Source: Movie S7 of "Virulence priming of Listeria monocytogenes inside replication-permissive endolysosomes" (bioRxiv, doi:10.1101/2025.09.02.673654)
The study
The authors infect human epithelial cell lines with Listeria monocytogenes and study eSLAPs, membrane-bound compartments described in their earlier work in which some of the bacteria can stay and multiply for a time instead of living in the cytosol.

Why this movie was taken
It follows a marker of membrane damage during infection. The cells are live LoVo cells (human colon adenocarcinoma) stably expressing mAG-Gal3 (cyan), a fluorescent galectin-3; galectin-3 is a host lectin that binds sugars exposed on damaged internal membranes. The bacteria express mCherry (orange), added at 20 per cell, with gentamicin in the imaging medium. Single panel; spinning disk confocal, 60x objective, maximum projection of a z-stack with 0.7 µm steps. The printed clock, time after infection, runs from 03h44m to 07h42m over 35 frames, about 7 min apart on average. Scale bar 10 µm.

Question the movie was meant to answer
Is galectin-3 signal found at the compartments holding bacteria, and if so when, and does it change over time?

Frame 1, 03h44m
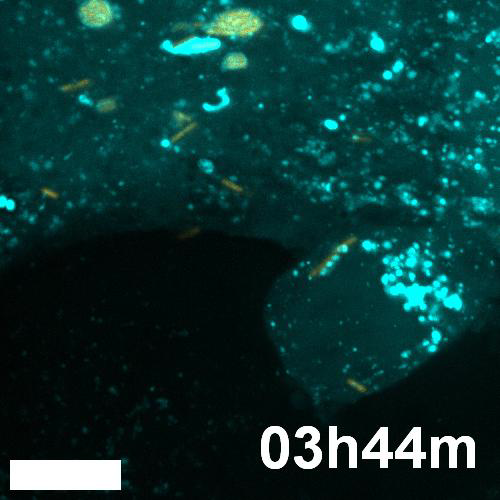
Human colon epithelial cells are hosting *Listeria* that have been taken up into membrane vacuoles. From other work, the bacterial toxin listeriolysin O perforates these vacuoles, and many bacteria escape into the cytosol, while some stay enclosed and multiply in eSLAPs [PMC7580998]. Galectin-3 is normally diffuse in the cytosol. When a membrane breaks, it reaches sugars on the lumenal side and concentrates there, so mAG-Gal3 reports damage.

At 3 h 44 min two rounded double-signal bodies in the larger cell, about 3 and 4.5 µm long, already carry galectin-3. It is strongest along their outlines, about twice the nearby cytosol around the rounder one, as a mildly damaged limiting membrane would look in projection. They are candidate compartments, although autofluorescence is possible. Most mCherry rods lie singly without a galectin-3 coat, so they may be cytosolic or inside intact vacuoles; this marker cannot separate the two. A longer rod in the smaller cell, probably two bacteria end to end, has galectin-3 puncta along its side rather than a shell. An elongated, intensely labelled body beside the larger double-signal body and a hook-shaped one could be damaged vacuoles or remnants left after escape. Many puncta have no bacterium, especially the smaller cell's dense cluster, probably damaged endolysosomes or galectin-3 taken up from outside.

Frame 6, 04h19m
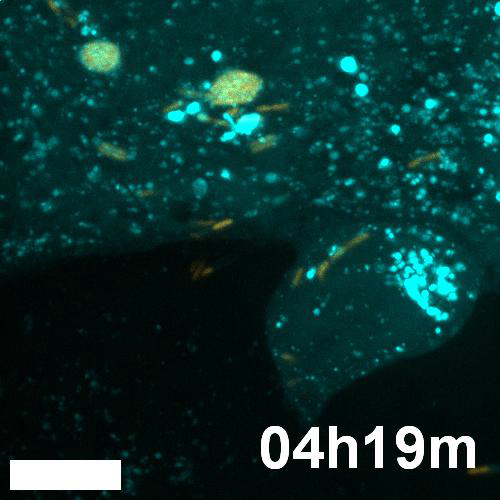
The two large double-signal bodies are growing, as compartments with dividing bacteria would. Between 03h51m and 04h19m the rounder one widens from about 2.8 to 3.2 µm and the other from about 3.5 to 4.0 µm, at constant mCherry density. Their galectin-3 stays moderate and strongest at the edge. One small body turns elongated, as if holding a rod, so it remains a candidate compartment. Autofluorescence is still possible for the large ones.

Most other visible *Listeria* behave like cytosolic bacteria: rods shift every few minutes without acquiring a galectin-3 coat, consistent with actin-based motility, although actin is not labelled. Several lie over the dim neighbouring region, and one sits more than 10 µm beyond the smaller cell from 04h05m, so bacteria are there already, by spread or separate infection.

The damaged membranes are being remodelled. The elongated galectin-3 body has broken into pieces by 03h51m, the hook curls up and disappears, and bright material then gathers beside the larger double-signal body. Repackaging of vacuole remnants, perhaps by autophagy, is plausible. In the smaller cell, the row of puncta leaves the long rod within 7 minutes, so it was probably passing endolysosomes.

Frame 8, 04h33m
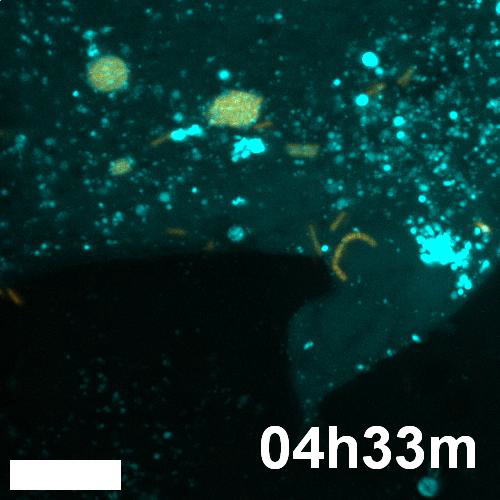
The two large double-signal bodies keep expanding, to about 3.3 and 4.0 µm by 04h33m, with galectin-3 still strongest along their edges and no rods resolved inside. A smaller one shifts and now looks like rods side by side under faint galectin-3, making it a better candidate compartment, although smearing is possible there.

Free *Listeria* keep moving without keeping a galectin-3 coat. In the smaller cell, the long mCherry body curls into an evenly banded arc about 6 µm long. A body of similar length was gently bent at 04h05m and straight afterwards, so a flexible chain of linked bacteria is the best reading; the banding probably comes from the z-steps.

The smaller cell itself starts to change: its margin caves in and a narrow tail forms, while its diffuse galectin-3 is almost unchanged, so the plasma membrane still holds the cytosolic pool. Its galectin-3-positive vesicles pack into a denser mass, perhaps through transport toward the cell centre; fusion cannot be resolved. The intense material under the larger double-signal body tightens into a granular clump and stays bright, so this damage is not cleared quickly.

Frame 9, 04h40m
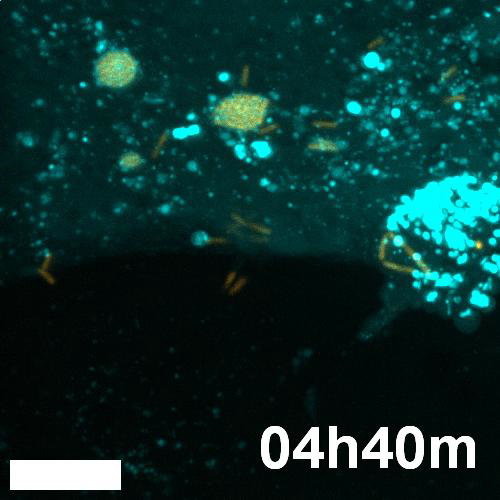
The smaller infected cell collapses within 7 minutes, probably detaching or dying. Its flat tail withdraws, leaving faint scraps, and galectin-3 vesicles now fill a rounded mass with a dim, bleb-like body at its edge. Diffuse galectin-3 is gone from the area the cell had covered and is nearly gone between the vesicles, so besides the withdrawal the cytosolic pool either bound newly damaged endolysosomes or leaked through a ruptured plasma membrane. Rounding also stacks vesicles in the projection, so not all of the increase need be new damage. Mitotic rounding is less likely, because it would not empty the cytosol.

The mCherry arc is now a sharply cornered loop at this cell's edge, touched by galectin-3 vesicles but not coated. Such joints further support a chain of linked bacteria, folded by the contracting cell.

In the larger cell, the side-by-side candidate becomes a spindle with patchy galectin-3, and an uncoated rod lies nearby, perhaps released. The two large double-signal bodies are a little larger, about 3.4 and 4.1 µm, with no flare. Two rods now overlie the dim neighbour, which fits spread but does not prove it.

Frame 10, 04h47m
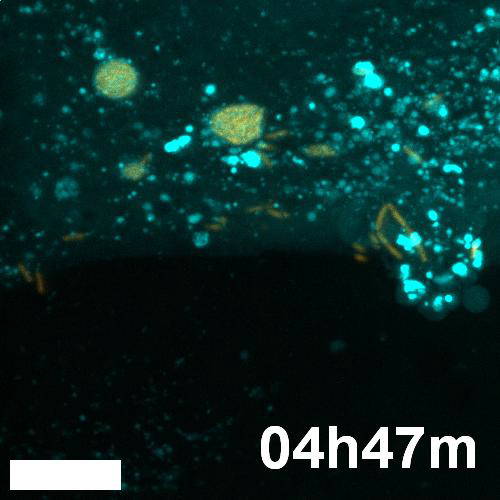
The smaller cell goes from collapse to disintegration or detachment: most of its packed galectin-3 vesicles are gone from view within 7 minutes, leaving scattered clumps among dim, bleb-like spheres. Loss this fast and this complete fits a dying cell lifting off the layer or out of the imaged depth, not repair or degradation of damaged membranes. It also makes mitotic rounding very unlikely. The larger cell's puncta show where the mass lay, either because it covered them or because that cell is moving in.

The mCherry loop outlasts the cell body and opens into a jointed hairpin, further supporting a chain of linked bacteria. Vesicles touch it, but no galectin-3 shell forms.

In the larger cell, the two large double-signal bodies persist, and the spindle's signal looks more even, so it remains a candidate compartment. The V-shaped pair at the border has become two separate rods, perhaps daughters parting. The rods over the dim neighbour have left that spot, so stable spread remains unproven.

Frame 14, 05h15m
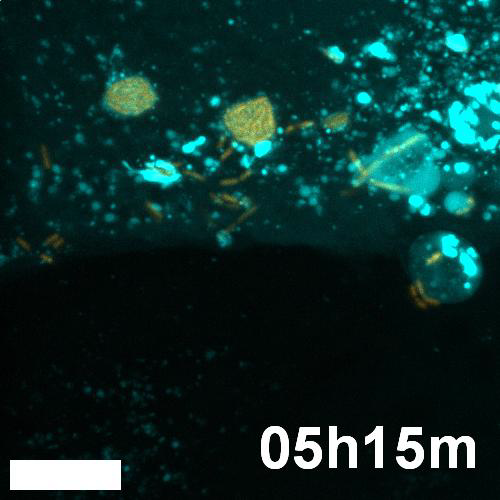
A small *Listeria* compartment in the larger cell ruptures late in this interval. Its faint galectin-3 thickens from 05h01m while the cytosol around it dims, then at 05h15m flares intensely around visible rods within 7 minutes, with uncoated rods nearby, perhaps released. The spindle and the two large double-signal bodies do not flare. The large ones instead keep growing, to about 3.9 and 4.6 µm, and as they fill with mCherry their interior galectin-3 weakens while an edge signal remains. Gross failure is compartment-specific.

The mCherry chain opens to about 13 µm and bends around a rounded space that glows faintly at 05h01m, is dark at 05h08m and fills with galectin-3 at 05h15m. Vacuole rupture is plausible; a bleb of the dead cell moving beneath the chain is an alternative.

The dead cell was not entirely lost, as I implied: a remnant seals into a sphere about 6.5 µm across, holding diffuse galectin-3 and bright clumps, with bacteria at its edge and apparently inside. At 05h01m and 05h08m rods project from it over the dim neighbour, joined by faint galectin-3 streaks, like protrusions carrying host cytosol. Another intense cluster enters from outside the view.

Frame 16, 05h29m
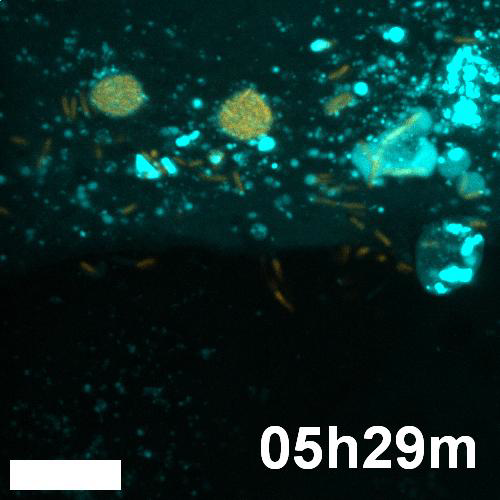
The flared *Listeria* compartment in the larger cell now fragments: its galectin-3 stays intense at 05h22m, then by 05h29m becomes two compact pieces, with uncoated rods between and beside them. This sequence fits rupture, bacterial escape and condensation of the broken membrane, although escape itself is not resolved.

Uncoated rods now reach beyond the border, over the dim neighbour, at several places. This strengthens the case for cell-to-cell spread, but protrusions or overlap remain possible. Evenly spaced or parallel rods may be one moving bacterium caught in successive z-planes, so they cannot be counted as growth.

The body bearing the mCherry chain brightens at 05h22m and keeps its galectin-3, bulging into lobes around the chain. Adjacent spheres look similar, with diffuse galectin-3 and either a clump or rods, so dead-cell fragments now seem likelier than vacuole rupture.

The spindle, with apparently parallel rods, shows no flare. The two large double-signal bodies expand to about 4.1 and 4.7 µm with only a faint galectin-3 edge. That is good evidence of bacterial growth inside, and compartments differ in when, or whether, their membranes fail outright.

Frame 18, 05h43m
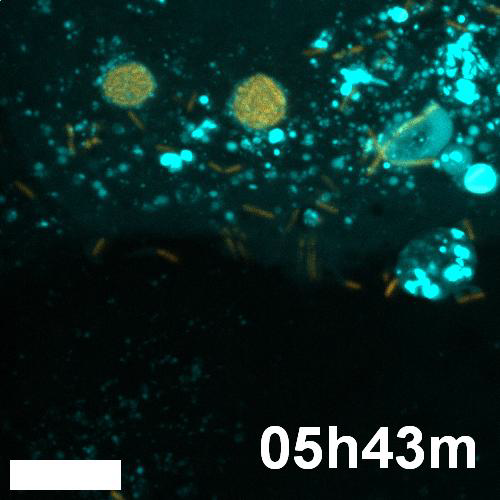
The spindle-shaped compartment, the candidate followed since about 04h33m, now appears to rupture. Its galectin-3 is faint around parallel *Listeria* at 05h29m and intense at 05h36m. By 05h43m it has crumpled into an angular, tailed remnant, with a mostly uncoated rod beside it. This repeats the first compartment's flare and condensation. Listeriolysin O probably breaks the membrane, galectin-3 binds the exposed sugars, and the bacteria leave, though their exit is unresolved. Its long persistence before the flare makes smearing unlikely and fits an eSLAP.

The two large double-signal bodies keep growing without a flare, to about 4.2 and 4.9 µm. Their interior galectin-3 has fallen to cytosol level or below, but a thin edge stays nearly twice as bright as the cytosol, which fits lasting mild damage of the limiting membrane.

The first compartment's remnants stay bright but round up into joined blobs. The chain-bearing body loses its side lobe and dims to an even dome, more like a dead-cell bleb than a ruptured vacuole. A uniformly bright sphere beside it has uncertain origin. The larger cell's margin bulges around rods, and two rods just outside trail or lie in faint galectin-3, probably protrusions carrying its cytosol.

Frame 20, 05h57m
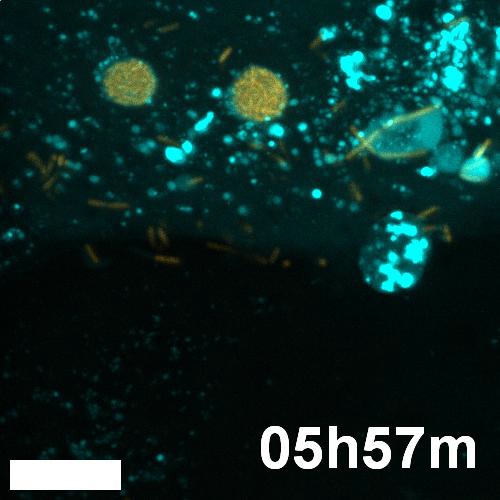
The two large *Listeria* compartments go on filling while ruptured ones condense. The large double-signal bodies reach about 4.5 and 5.0 µm by 05h57m, nearly round and densely packed with mCherry, with galectin-3 left only as a thin, dotted edge. Bacterial multiplication inside explains this better than any change in membrane damage.

The spindle's remnant first bends its tail, then contracts into a compact, knobbly clump with no rod clearly inside, while pieces of the first compartment remain intense about 40 minutes after its flare. The broken membranes are probably crumpling or being packaged for autophagy, but neither has been cleared.

Uncoated bacteria fan out about 8 µm past the border at 05h50m, then vanish from there within 7 minutes as the margin flattens. Retracting protrusions would fit, as would few fast bacteria recorded in successive z-planes. Two other rods hold their place just outside the border, one joined to the larger cell by a faint galectin-3 tail, so protrusions are likely; transfer remains unproven.

The chain-bearing body brightens and dims again. The uniformly bright sphere dims by 05h57m, exposing rods, either by leaking soluble galectin-3 or because a neighbouring body replaced it. A faint patch beside a rod is a new candidate compartment.

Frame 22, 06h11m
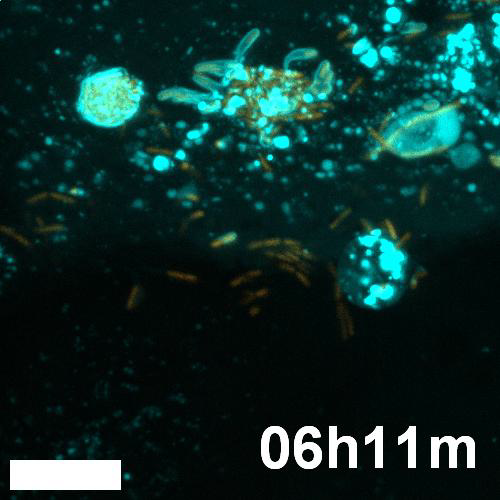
The two large bodies in the larger cell prove to be crowded *Listeria* compartments, and both fail between 06h04m and 06h11m, after growing to about 4.6 and 5.1 µm. One stays round, swells slightly and goes from a thin galectin-3 edge to intense label around a granular mCherry interior, fitting a broadly perforated but still contained compartment. The other breaks open: packed rods spill from its outline among galectin-3 clumps, while sheaths several micrometres long, some enclosing rods, radiate outward. Moving bacteria are probably pushing or dragging out damaged membrane, perhaps with actin's help. Autofluorescence, which I kept open for these bodies, is now very unlikely; they fit eSLAPs that held growing bacteria for over two hours behind a mildly damaged membrane.

Listeriolysin O is the likely cause. The near-simultaneous flares suggest a shared stress in this cell, though coincidence is possible. Size alone is not the trigger, since the smaller compartments failed earlier. The chain-bearing body dims at 06h04m and regains galectin-3 at 06h11m, so its signal is reversible and its identity remains open. Near the border most rods remain uncoated, but one carries galectin-3, perhaps a membrane remnant.

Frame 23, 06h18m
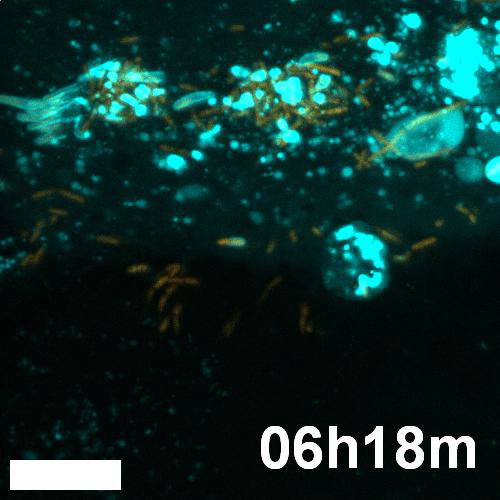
The second large eSLAP now opens, so the contained state at 06h11m was a brief stage between perforation and breakup. Within 7 minutes its round outline gives way to loosely packed *Listeria* among galectin-3-bright clumps, and damaged membrane streams from one side as a sheaf of sheaths more than 7 µm long. Bacteria are probably pulling membrane out as they leave, perhaps by actin-based motility. The parallel, stepped strands may be fewer moving sheaths caught in successive z-planes.

The first large compartment is a step ahead: most of its radiating sheaths are gone, its galectin-3 has gathered into compact globules, and uncoated rods spread around it. One sheathed rod lies apart between the two, so some bacteria leave still wrapped in damaged membrane. The rod near the border keeps galectin-3 on only one half, which fits a membrane remnant being shed slowly.

Other uncoated rods again fan out over the dim neighbour, but spread remains unproven. The chain-bearing body is little changed.

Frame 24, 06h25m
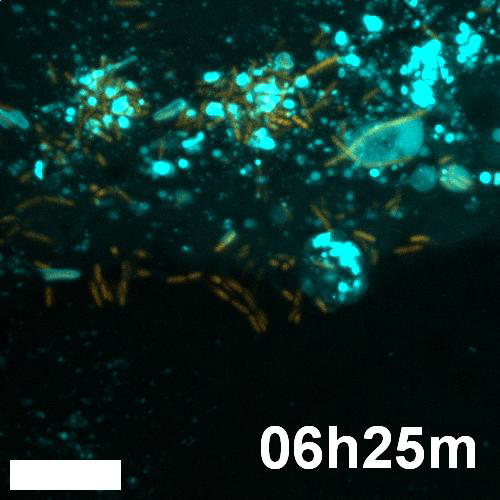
The two opened eSLAPs are now dispersing *Listeria* into the host cell, and the damaged membrane left behind is condensing. The second compartment loses almost all its sheaf of sheaths within 7 minutes, leaving globules and one thin strand among loosened rods. It repeats the first compartment's course about one frame later. Around the first, uncoated rods spread farther while galectin-3 stays in compact clumps.

A fully galectin-3-coated rod now lies at the cell border, where none was before. It may have carried its sheath there from an eSLAP; actin-based motility is easily fast enough, but the journey was not recorded. The half-coated rod still keeps its galectin-3, so shedding can be slow.

Uncoated rods form two parallel files along the margin, which could be chains or moving bacteria recorded repeatedly.

The intense body beside the chain-bearing one has probably dimmed, revealing striped rods inside, as leakage of soluble galectin-3 would do. It was partly out of view before, so its identity is uncertain.

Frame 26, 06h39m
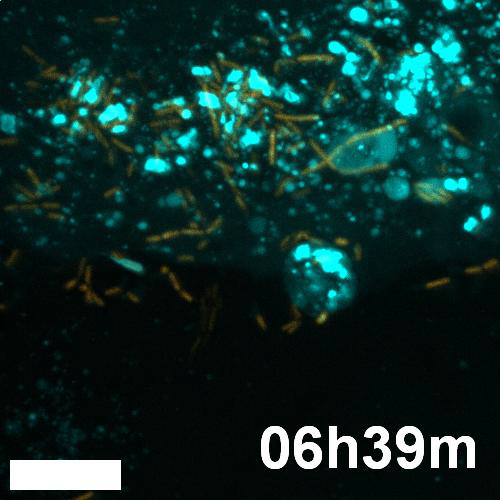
The opened eSLAPs keep shedding *Listeria* while their broken membranes collapse into fewer, coarser pieces. Around both, rods spread and most remaining thin sheaths disappear, leaving galectin-3 in chunky clumps. The sheathed rod between them is replaced within 7 minutes by uncoated rods beside galectin-3 fragments, suggesting that a membrane coat can be lost quickly, although identity across frames is uncertain.

Near the border, a fully coated rod sits just inside the margin at 06h32m and at the edge by 06h39m. If it is the same bacterium as before, it moves micrometres without losing its coat.

The striped body beside the chain-bearing one flares with galectin-3 at 06h32m, then dims by 06h39m with its rods still packed inside. The chain-bearing body dims in the same interval. One-way leakage, my earlier explanation, cannot account for this. Reversible entry of galectin-3, as in transient perforation and repair, is a guess; movement in depth could also contribute.

Uncoated rods still overlie the dim neighbour, and one appears about 20 µm beyond the border. It is too far for simple overlap by the margin, but its origin is unseen: a bacterium already lay far outside the labelled cells at 04h05m, so it need not come from the opened eSLAPs.

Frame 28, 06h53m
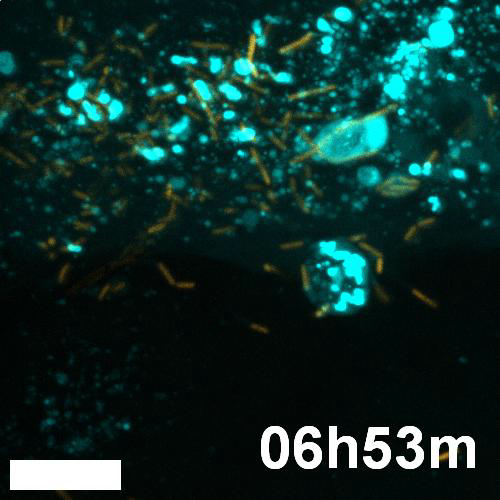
The two opened eSLAPs are losing their identity as compartments: by 06h53m *Listeria* are scattered through the surrounding cytoplasm, while galectin-3 remains in separate, rounder clumps. The damaged membrane has contracted but is still marked about 40 minutes after the flares, so the mark outlasts the bacteria's confinement.

The coated rod at the border probably loses its sheath. By 06h46m its coat is a thin strand with swollen ends, without a clear rod inside, and by 06h53m only a small clump lies nearby. An empty sheath collapsing after the bacterium slips out would fit, though the exit itself was not recorded.

The chain-bearing body brightens between 06h46m and 06h53m, most intensely as a smooth cap at one end, while the chain barely changes shape. Fresh local damage or an adjoining galectin-3-filled bleb could explain this. The striped body does not flare again, leaving repair possible but untested. A faint oblique mCherry band across the margin fits a fast bacterium recorded through successive z-planes.

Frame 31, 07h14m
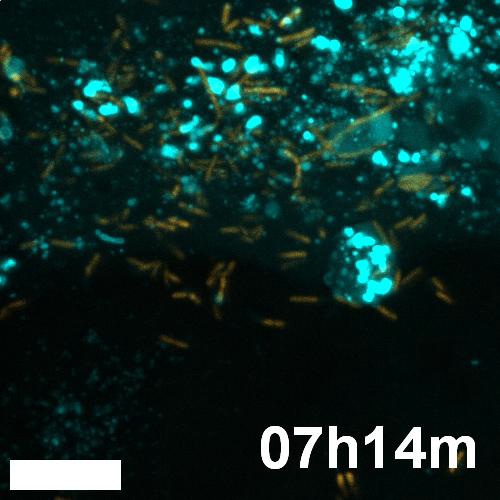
The chain-bearing body loses its galectin-3 while the *Listeria* chain persists. It is bright at 07h00m, but by 07h07m only a faint, even glow, about half as strong, remains within nearly the same outline. Similar dips at 06h04m and 06h39m reversed, so one-way leakage or fresh membrane damage explains the signal poorly. It is mostly diffuse and changes within minutes, unlike the condensed remnants of ruptured compartments, which hold their mark; this favours soluble galectin-3 in a dead-cell bleb, although why it fluctuates is unclear. A dim sphere beside it flares at 07h00m, then tightens into small clumps by 07h14m. This resembles vacuole rupture, but no bacterium is visible inside.

The clumps from the two large eSLAPs are still intense about an hour after their flares, with uncoated rods among them. More bacteria now line the border; one appears about 7 µm beyond it and a pair nearly 20 µm away, compatible with spread without showing entry. A rod over the margin carries galectin-3 near one end, probably a membrane remnant. Inside the margin, a curved galectin-3 strand without clear mCherry may be a shed sheath.

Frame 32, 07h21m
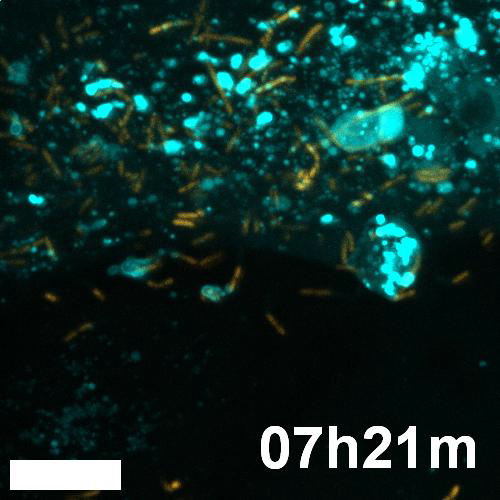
The galectin-3 lost from the chain-bearing body returns within 7 minutes, filling its outline and concentrating in a smooth, intense cap at the end that capped earlier. This is its third such recovery. The chain's mCherry stays almost constant through the loss and return, so the body simply drifting out of the imaged depth is unlikely. Reversible exchange with galectin-3 outside, or a bleb that shrinks and refills, is possible, but nothing here reports its membrane. The striped body stays dim. The jointed *Listeria* chain trailing from the chain-bearing body is replaced by a curled, dense-ended one.

At the border, two galectin-3-rich bodies appear with bacteria: an elongated one with a rod at its tip, and a rounded one with mottled mCherry beside a rod, near where the partly marked rod lay. They could be damaged vacuoles formed during cell-to-cell spread, bulbous protrusions carrying host cytosol, or shed sheaths. Most rods nearby remain uncoated. Clumps from the opened eSLAPs stay intense about 70 minutes after their flares, so these damaged membranes are condensed but not cleared.

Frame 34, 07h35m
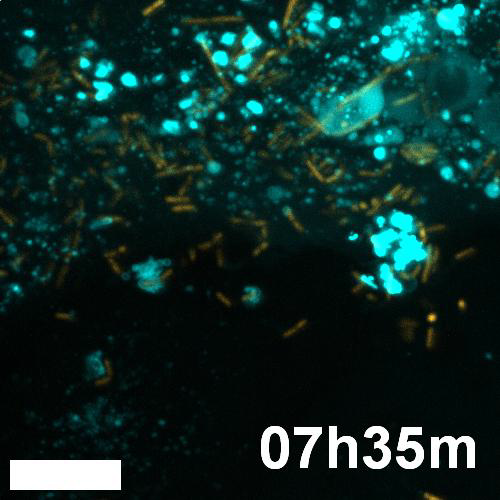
*Listeria* now show the best evidence so far for cell-to-cell spread. By 07h28m a galectin-3-rich body containing mCherry appears about 7 µm inside the dim neighbour; by 07h35m it is a fainter patch beside a jointed bacterial pair. This fits a bacterium breaking its secondary vacuole, the double-membraned compartment left after a protrusion is engulfed. The galectin-3 could come from either cell, and entry was not recorded.

The elongated border body becomes a ruffled tangle with rods among its folds, favouring damaged membrane over the smooth, cytosol-filled protrusion I allowed. The rounded one shrinks to a crescent around mCherry.

The dead-cell sphere loses its diffuse galectin-3 and outline, while its clumps stay intense and rods lie around it. Its membrane has probably failed, leaking soluble galectin-3 but keeping the bound fraction.

The first eSLAP-derived pieces round into globules, still bright. The chain-bearing body's cap fades, and the striped body keeps its packed rods without flaring.

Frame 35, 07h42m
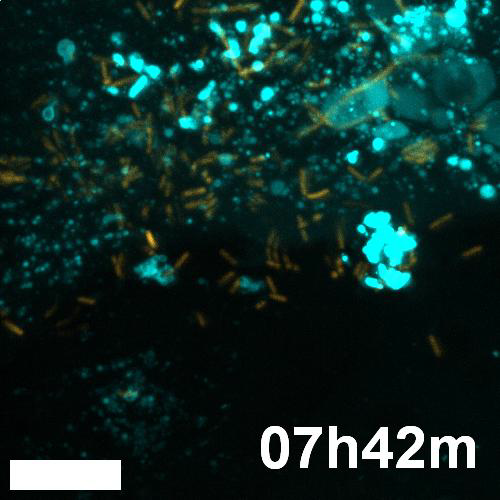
The ruptured eSLAPs end the movie as condensed remnants without enclosed *Listeria*: their galectin-3 clumps shift by a few micrometres but stay intense about 90 minutes after the flares, with mostly uncoated rods among them. The area of the brightest material has fallen only by about a quarter to a third since the compartments opened. The strong mark thus arrives at rupture, on membranes that had carried only a faint edge of galectin-3, and then stays with the broken membrane rather than the bacteria. Slow clearance, or membrane packaged but not degraded, could explain this.

Uncoated rods crowd the border, probably by actin-based motility. The tangle there keeps its galectin-3, but the crescent flattens and fades, so smaller damaged membranes may disperse sooner. In the dim neighbour the jointed pair is no longer distinguishable, but a compact galectin-3 patch with mCherry at its side now lies about 4 µm away among its puncta. It may be the same bacterium and broken membrane carried toward the cell centre, as after a secondary vacuole breaks; spread is likely, but entry was not recorded.

The chain-bearing body keeps its chain while its cap fades further, and the striped body still holds packed rods without flaring.

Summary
*Listeria* enter epithelial cells in vacuoles; most reach the cytosol, while some stay enclosed and multiply in eSLAPs. Galectin-3 binds lumenal sugars when membranes break. From 03h44m the larger cell held two large compartments edged with weak galectin-3. Between 03h51m and 06h04m they grew from about 2.8 to 4.6 µm and from 3.5 to 5.1 µm at constant mCherry density, so bacteria were multiplying inside. Meanwhile, a smaller infected cell collapsed (04h40m) and left debris carrying bacteria.

Compartments then failed one after another: a small one flared with galectin-3 at 05h15m, a spindle-shaped one at 05h36m and both large ones by 06h11m. Listeriolysin O is the likely cause. One large compartment was already open at 06h11m and the other opened by 06h18m. Galectin-3-positive sheaths extended outward, then largely vanished as mostly uncoated rods dispersed. The broken membrane condensed into clumps still bright at 07h42m. Bacteria crowded the border with a dim neighbour, some in probable protrusions, and a few appeared beyond it. Spread is likely, but entry was not recorded.

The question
Yes. Galectin-3 is found at the compartments from the first frame (03h44m), and its pattern changes in steps. While bacteria grow, a faint edge stays roughly 1.3 to 2 times brighter than nearby cytosol; the signal over the interior fades to cytosol level or below by 05h43m. It becomes intense within one frame interval: at 05h15m and 05h36m for two smaller compartments, and by 06h11m for both large ones. After opening, it moves to sheaths (06h11m, 06h18m), then to clumps that persist without enclosed bacteria (06h53m, 07h42m).

The answer is clear for one cell. When the faint label first arrived is unknown, because the compartments formed before filming, and the projection cannot fully separate membrane from lumen.

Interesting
1. Both large eSLAPs flared within the same 7 minutes, after more than two hours of growth. A cell-wide trigger, such as a failing repair capacity, is possible; confidence is low with two compartments in one cell. Size alone is not the trigger, since smaller ones failed first. Test: time many pairs within and between cells, with or without repair (ESCRT) knockdown.

2. Damaged membrane formed sheaths, some enclosing rods. Bacteria may leave by pushing out membrane rather than through a clean hole. Confidence in the sheaths is high, in the mechanism moderate. Test: image actin and membrane faster, comparing wild-type with ΔactA bacteria.

3. A faint galectin-3 edge accompanied the large compartments throughout their growth. It suggests limited, lasting damage that an eSLAP survives, with outright failure exposing far more sugar. Bacterial autofluorescence or bleed-through is unlikely, since the interior signal fell as bacteria multiplied; an edge signal on a growing compartment also appears with galectin-8 in a companion movie. Confidence is moderate, because neighbouring galectin-3 vesicles add to the edge. Test: use sugar-binding-deficient galectin-3, and photobleach single compartments to see whether signal re-enters.

